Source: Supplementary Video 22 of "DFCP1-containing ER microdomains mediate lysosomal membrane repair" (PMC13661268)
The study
The authors damage lysosomes in cultured human cells, mostly with LLOMe, a compound that rapidly and specifically injures lysosome membranes, and study how cells respond. One protein of interest is DFCP1, an ATPase that binds the endoplasmic reticulum (ER) and the lipid PI3P. Another is VPS13C, a lipid channel protein that transfers lipids between membranes.

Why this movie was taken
To compare VPS13C in cells with and without DFCP1. Left panel: wild-type (WT) U2OS cells. Right panel: U2OS DFCP1-knockout cells (DFCP1KO). Both transiently express VPS13C-Halo, the only marker shown; the display appears to be inverted greyscale, so darker means more VPS13C signal. Lysosomes and ER are not separately labelled. LLOMe (250 µM) is added during the recording, as indicated in the movie. Live imaging, one image every 10 s for 30 min; the printed clock runs from 00:00 to 30:00 (min:s). Scale bar 5 µm.

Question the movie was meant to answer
How does the distribution of VPS13C behave over time around LLOMe treatment, and does it differ between cells with and without DFCP1?

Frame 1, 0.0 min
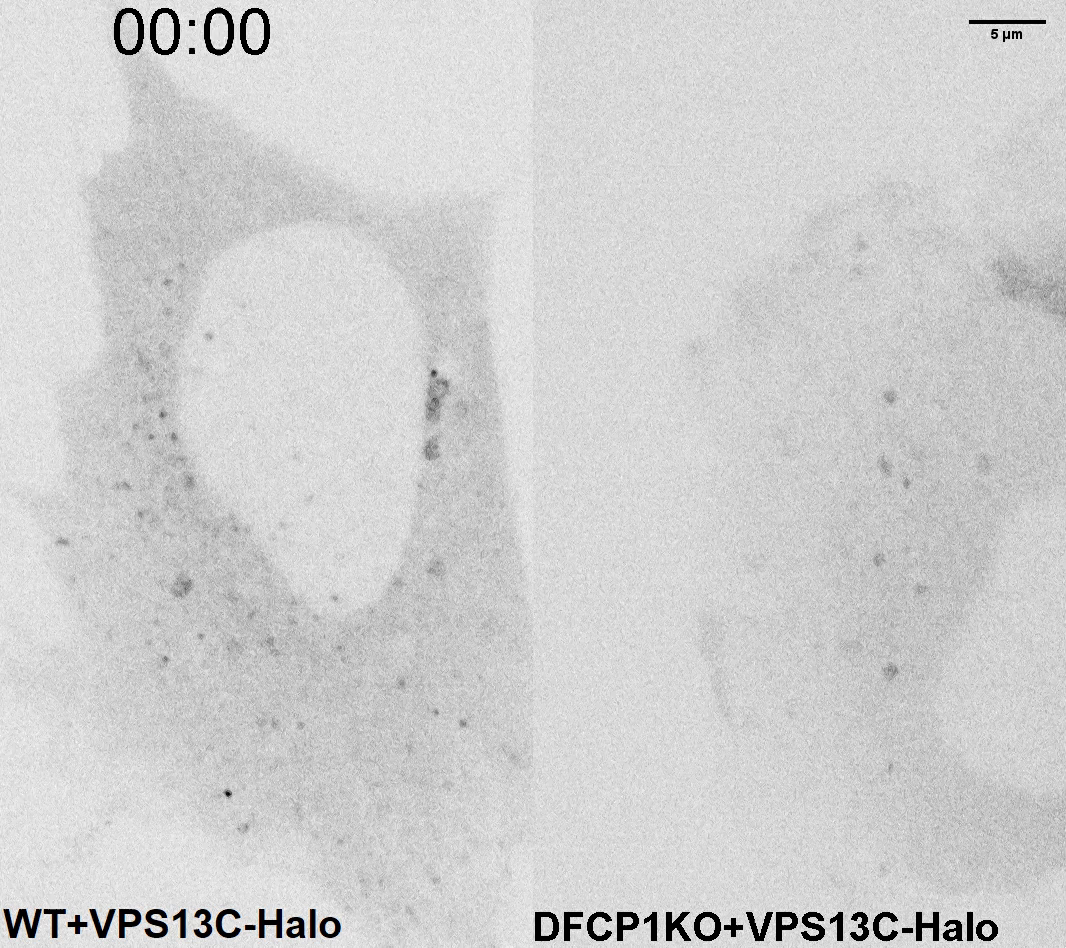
VPS13C is mostly at rest in both cells, spread through the cytoplasm with only a minority held on small structures. From other work, VPS13C is a long, rod-like protein that holds the ER through VAP proteins and late endosomes or lysosomes through Rab7, so lipids can slide along its hydrophobic groove between the two membranes. LLOMe enters lysosomes, where cathepsin C converts it into membrane-disrupting polymers. Damaged lysosomes are known to recruit VPS13C within minutes, probably to receive lipid for repair. The experiment asks whether DFCP1, which binds ER and PI3P, affects that recruitment or how long it lasts.

No LLOMe addition is marked yet, so this is the baseline. In the wild-type cell, diffuse VPS13C fills the cytoplasm and is largely excluded from the nucleus. Scattered puncta and a few larger clusters, some ring-like, lie beside the nucleus, where lysosomes commonly gather; these are probably resting ER–endolysosome contacts, though without a lysosome marker that is inferred. The knockout cell also has puncta, so DFCP1 is not strictly required for this localization. Its puncta are fewer and its diffuse pool fainter, which may simply reflect lower transient expression, so each cell is best compared with its own baseline.

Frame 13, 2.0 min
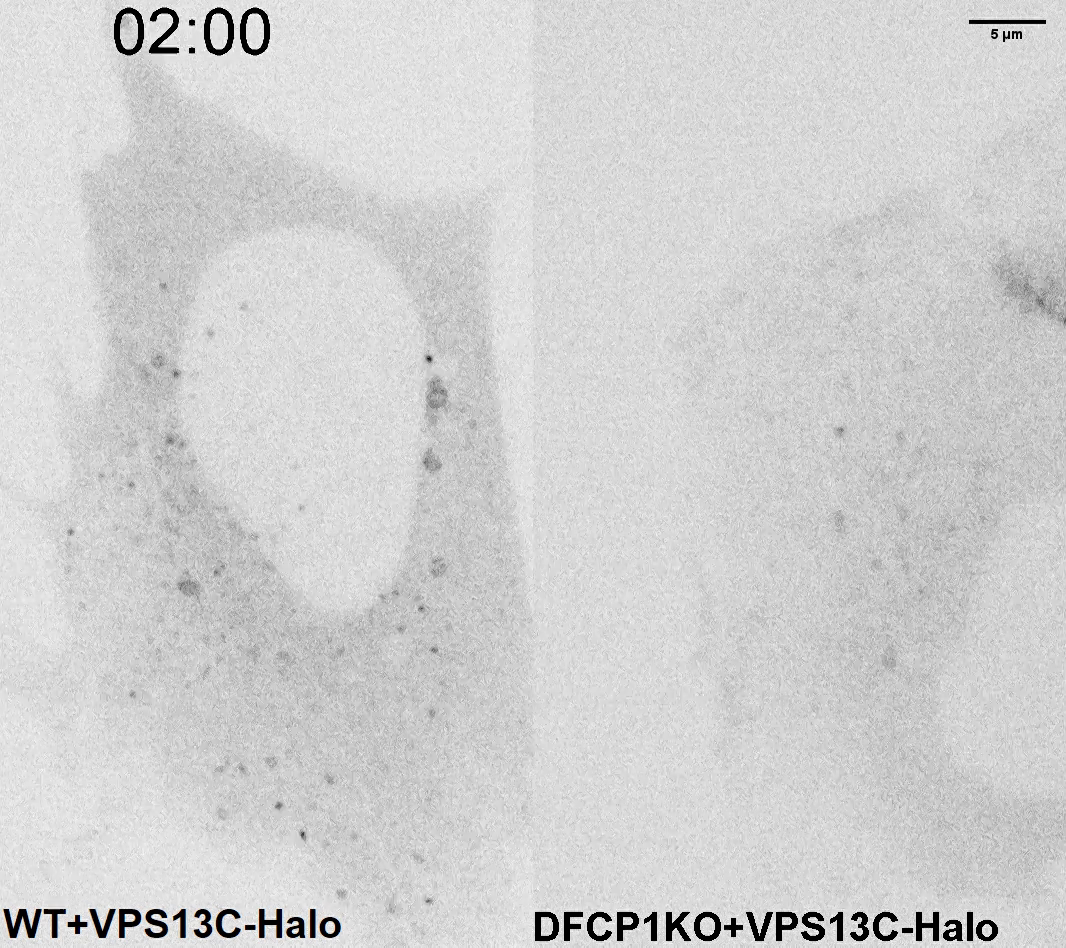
VPS13C remains in its resting distribution in both cells: no LLOMe addition is marked yet, and neither cell shows a sustained shift from the cytoplasmic pool onto puncta. In the wild-type cell, the larger ring-like structures beside the nucleus keep their label and nearly their position for the full two minutes, with only local rearrangement in the cluster along one nuclear edge. VPS13C therefore appears to stay associated with these organelles, although steady labelling could also hide continual exchange of individual molecules. The smaller puncta change position between images, as expected if VPS13C rides on endolysosomes moved by microtubule motors while they remain tethered to the ER; that link is inferred, since neither organelle is labelled.

The knockout cell's few puncta also shift and vary in contrast, so puncta are mobile without DFCP1. Some look fainter now, but movement through the focal plane could explain this, so it is not evidence of VPS13C release.

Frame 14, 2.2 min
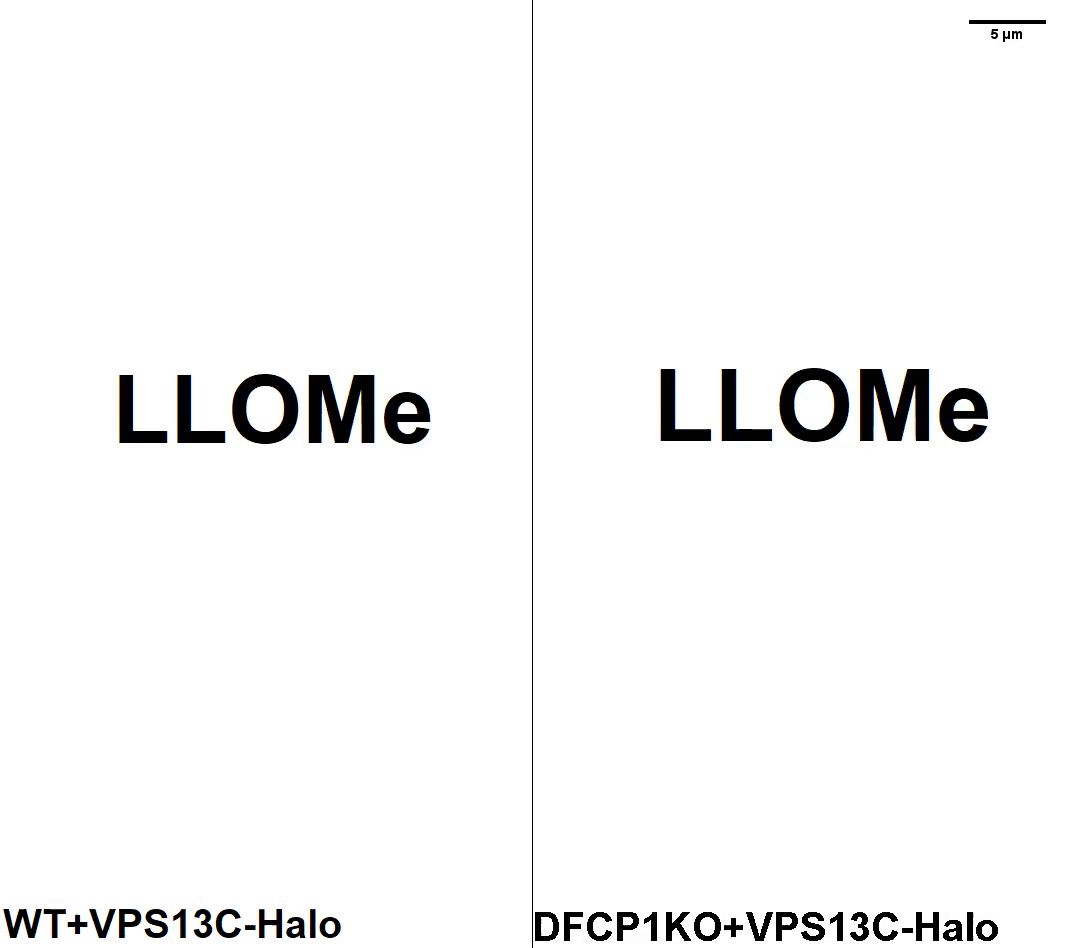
Both cells now meet LLOMe: a title card replaces the images just after two minutes, marking the addition, so VPS13C cannot be followed at this moment and the missing signal is not a loss of protein. The baseline therefore ends with VPS13C still mostly cytoplasmic in both cells, on ring-like structures and puncta beside the wild-type nucleus and on a few faint puncta in the knockout.

From other work, LLOMe crosses membranes freely and becomes destructive only after cathepsin C polymerizes it inside lysosomes, so protons and calcium probably begin leaking within the first minutes. If damage recruits VPS13C, the cytoplasmic pool should thin as puncta or rings multiply and strengthen. Because DFCP1 is absent from only one cell, the informative comparison is when that shift starts, how far it goes and whether it reverses, each judged against that cell's own baseline.

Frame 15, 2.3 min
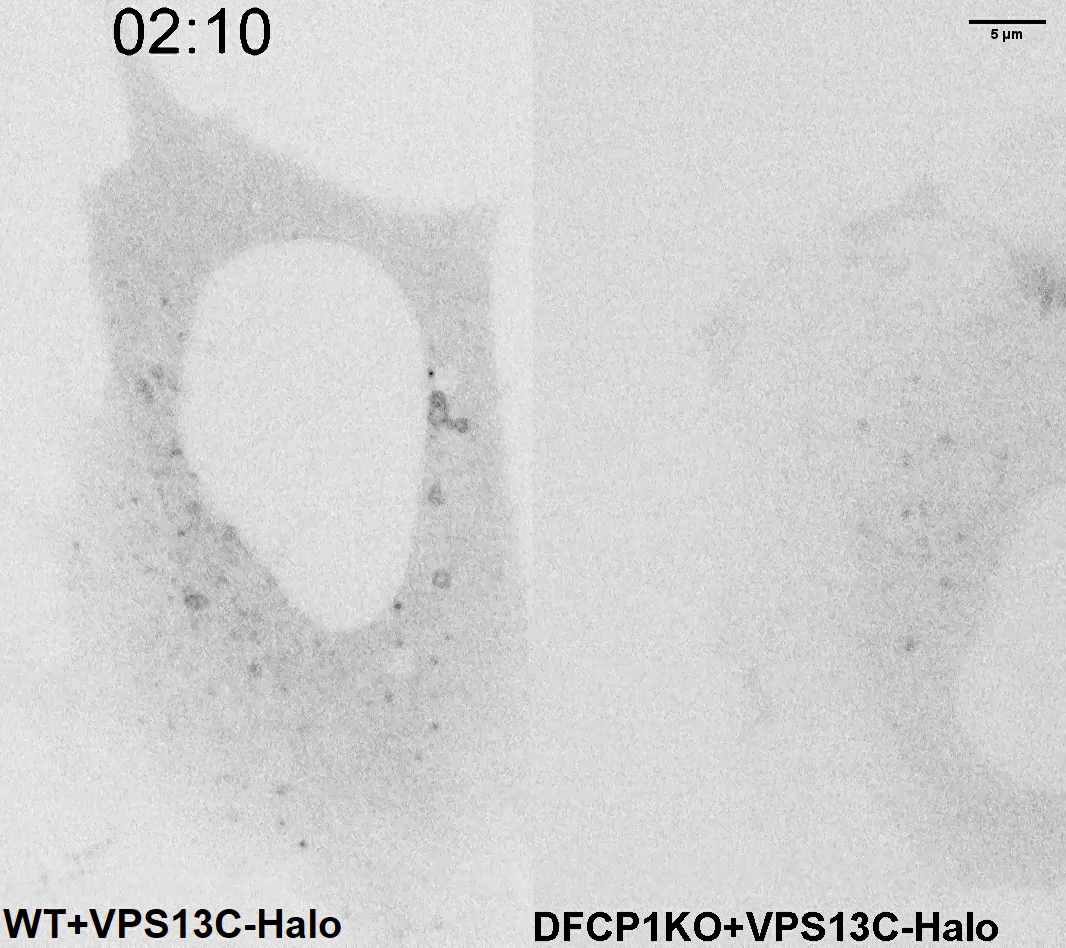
VPS13C shows no recruitment yet that can be separated from a change of view. In this first image after the LLOMe card (clock 02:10), both cells look as if the focal plane moved when the drug was added. The knockout cell's cytoplasmic VPS13C drops by roughly a third in one step and its puncta fade with it, while the wild-type nucleus becomes more sharply outlined and many of its small puncta leave the plane. A loss from cytoplasm and puncta together is the opposite of what recruitment would do, so it probably reports focus, not biology, and the knockout response has to be read against this lower starting point.

The wild-type cell still holds most VPS13C in the cytoplasm, with rings, clustered rings and puncta flanking the nucleus; a few rings look clearer, which the new plane can explain. A lag is expected anyway, because LLOMe must first diffuse in, reach lysosomes and be polymerized by cathepsin C. VPS13C cannot report leakage directly.

The larger wild-type structures have pale centres, which places VPS13C around the organelle's surface, as expected for a cytosolic protein bridging to the ER.

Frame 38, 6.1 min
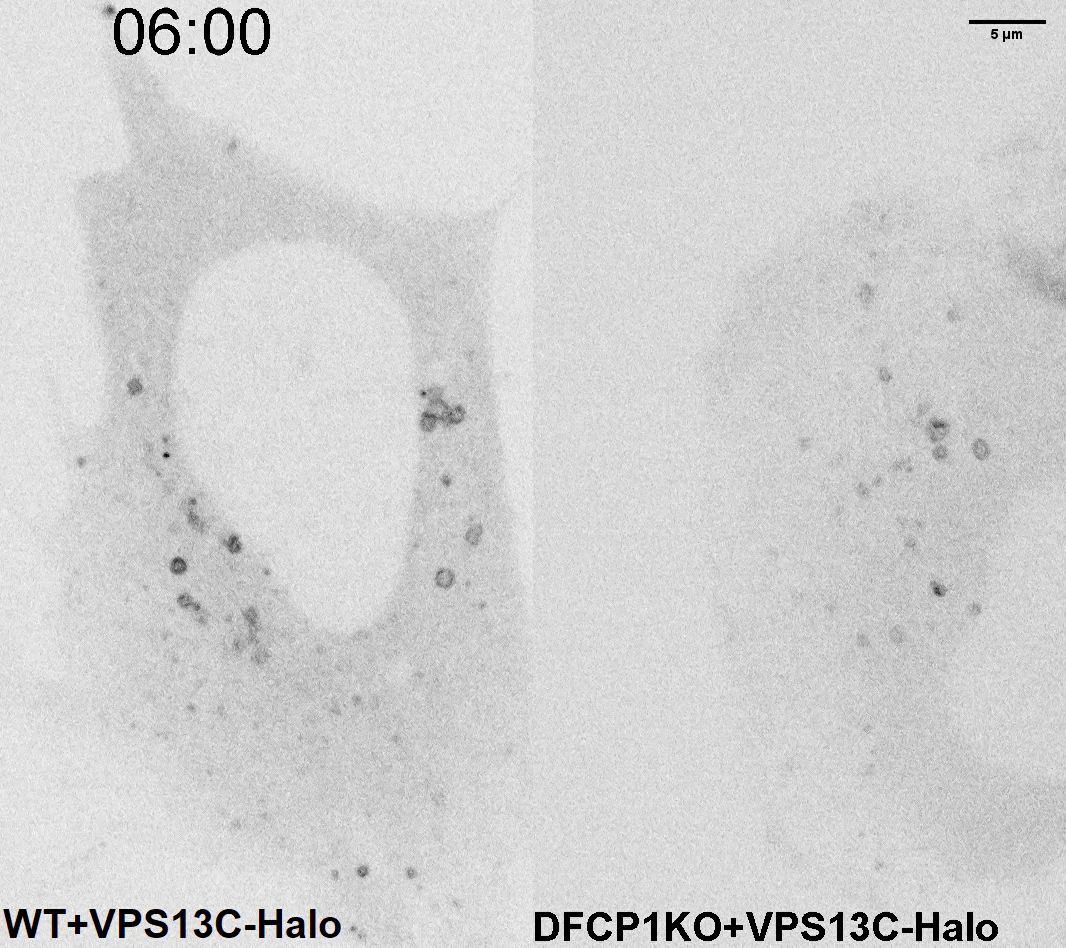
VPS13C is now gathering on organelles in both cells, as expected once LLOMe has begun injuring lysosomes. In the wild-type cell the shift starts within about 40 s of the first post-drug image: a ring beside the nucleus strengthens sharply by 02:50, then more rings appear or sharpen along the opposite nuclear edge through 06:00, by when organelle-bound signal has roughly doubled. That first ring is paler again at 06:00, so binding may fluctuate on single organelles. The knockout cell starts lower, after dimming in the first post-drug image. Its puncta strengthen from about 03:10, pass their baseline by 04:00, and several are clear rings by 06:00, when bound signal is two to three times its own baseline. VPS13C recruitment therefore does not require DFCP1; the apparent delay of about a minute could reflect the focus change or weaker expression.

From other work, damage relieves VPS13C autoinhibition, letting it bind Rab7 on lysosomes (PMC12081312). Both cells still keep a large cytoplasmic pool, so recruitment is partial. The rings, roughly 1 µm across, probably outline enlarged endolysosomes; osmotic swelling could contribute, but without a lysosome marker that is a guess.

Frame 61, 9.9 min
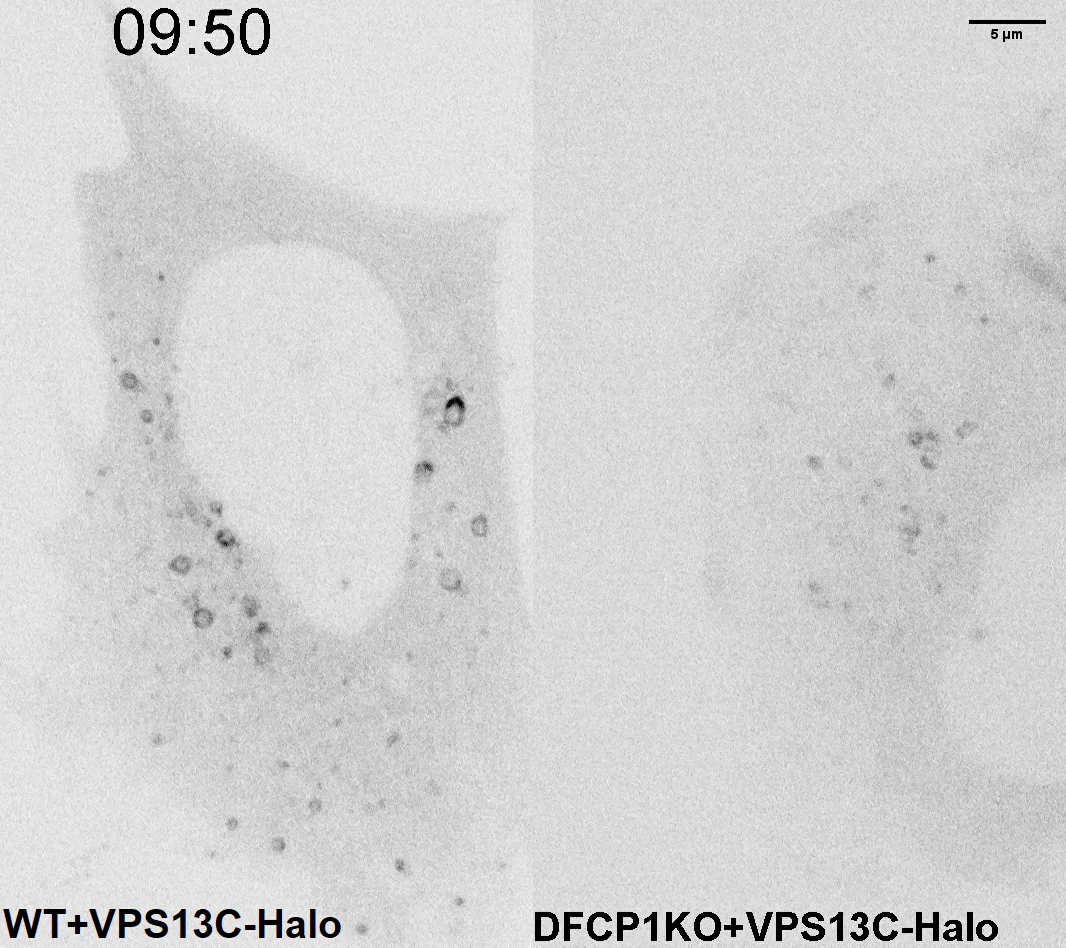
VPS13C recruitment is now diverging from organelle to organelle in the wild-type cell instead of rising uniformly. In the cluster flanking the nucleus, one ring strengthens from about 07:20 and becomes strongly one-sided, with a dense cap by 09:10 that is darker still at 09:50. A neighbouring ring, evenly labelled until 08:30, also becomes a crescent. Meanwhile, the strong ring across the nucleus fades gradually, and a large one below the cap pales. VPS13C therefore seems to concentrate on part of some membranes while leaving others, probably because organelles are damaged and repaired at different times. The caps could be extended ER contacts or local damage sites; without ER or lysosome markers, an overlapping organelle remains possible.

In the knockout cell, VPS13C stays on mobile puncta and small rings but does not build up further; the clearest rings of 06:00 are fainter by 09:50. Weak expression or focal drift could contribute, so this is not yet evidence that DFCP1 sustains recruitment.

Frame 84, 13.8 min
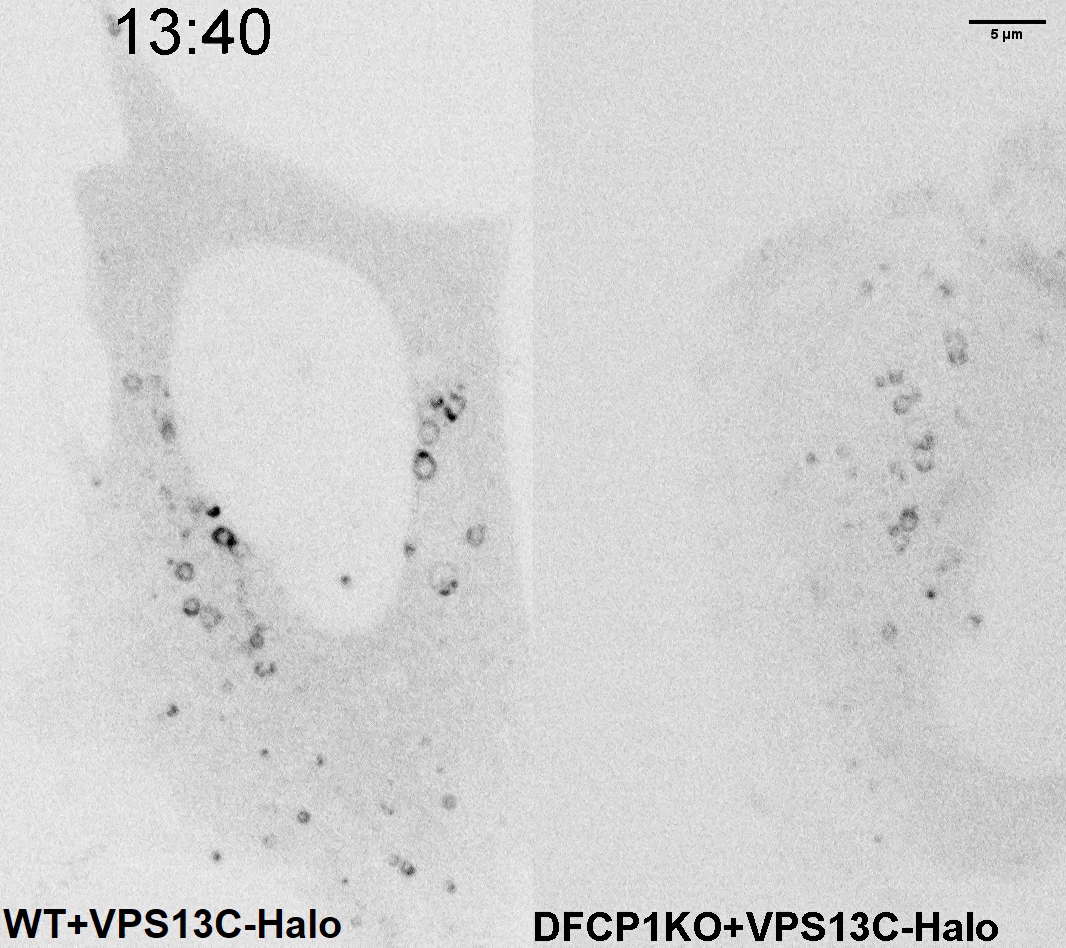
VPS13C keeps accumulating in the wild-type cell, increasingly in dense patches on selected organelles. Beside the nucleus, a punctum and its neighbouring ring strengthen between 09:50 and 11:50 and stay strong. Across the nucleus, a capped organelle opens into a clear ring by 11:10 and keeps its cap through 13:40, so enrichment on part of a membrane can last minutes. The ring above it loses its single cap, and VPS13C there is split into several dense spots by 13:40. Possible causes are remodelled ER contacts, membrane deformation or overlapping vesicles. A paler ring between them stays weakly labelled, so recruitment still looks organelle-specific, probably following local damage. The opening of the ring could be swelling or a focal shift.

The knockout cell's recruitment has not collapsed, as its fading at 09:50 might have suggested: from 10:30 it climbs again, to roughly one and a half times its 09:50 level by 13:40, with several paired or clustered rings. One of these rings carries VPS13C mainly on one side from 10:50 to 12:50. Uneven loading of a membrane therefore also occurs without DFCP1, though its patches are paler in absolute terms, as is its cytoplasm. Both cells retain a cytoplasmic pool.

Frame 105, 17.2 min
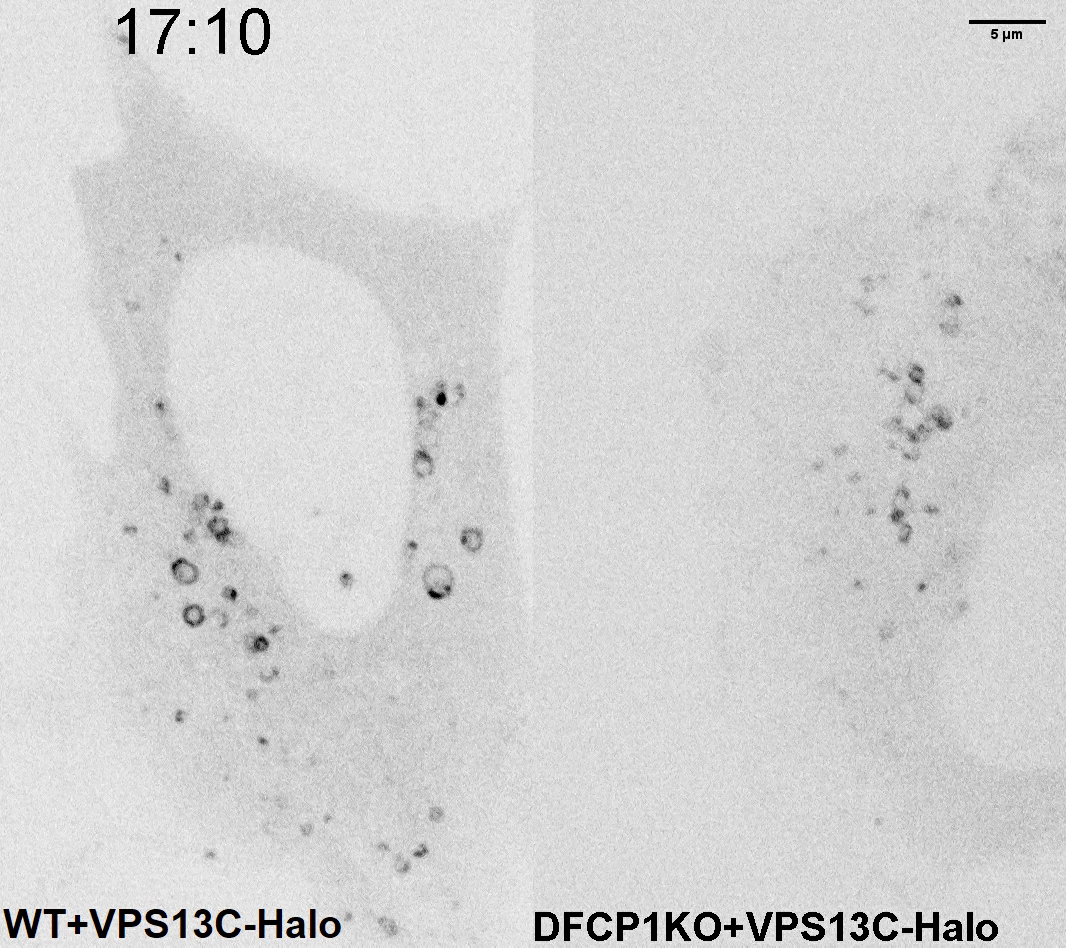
VPS13C is now turning over between organelles in the wild-type cell: some lose it while neighbours gain it, and the total bound signal levels off from about 16:30. The dense punctum and adjoining ring beside the nucleus, strongest until about 14:50, fade gradually through 17:10. Two rings just farther from the nucleus strengthen instead. One changes from one-sided to evenly labelled, and the other widens from roughly 1.2 to 1.7 µm, suggesting swelling, fusion or lipid delivery, although a focal shift is possible. Across the nucleus, the scattered spots above the capped ring give way by 14:20 to one very dense punctum that stays through 17:10, while the long-lived cap below it weakens and the large pale ring's crescent becomes denser. Such staggered gains and losses would fit asynchronous damage and repair, though VPS13C loss alone does not show that an organelle has healed.

In the knockout cell, VPS13C is still building, by roughly 40% between 13:40 and 17:10, on rings and puncta crowded beside the nucleus. One ring carries a dense cap on one side at 16:30 and 16:50, almost as dark as the wild-type caps, and is weaker by 17:10. Neither continued recruitment nor strong local enrichment therefore needs DFCP1.

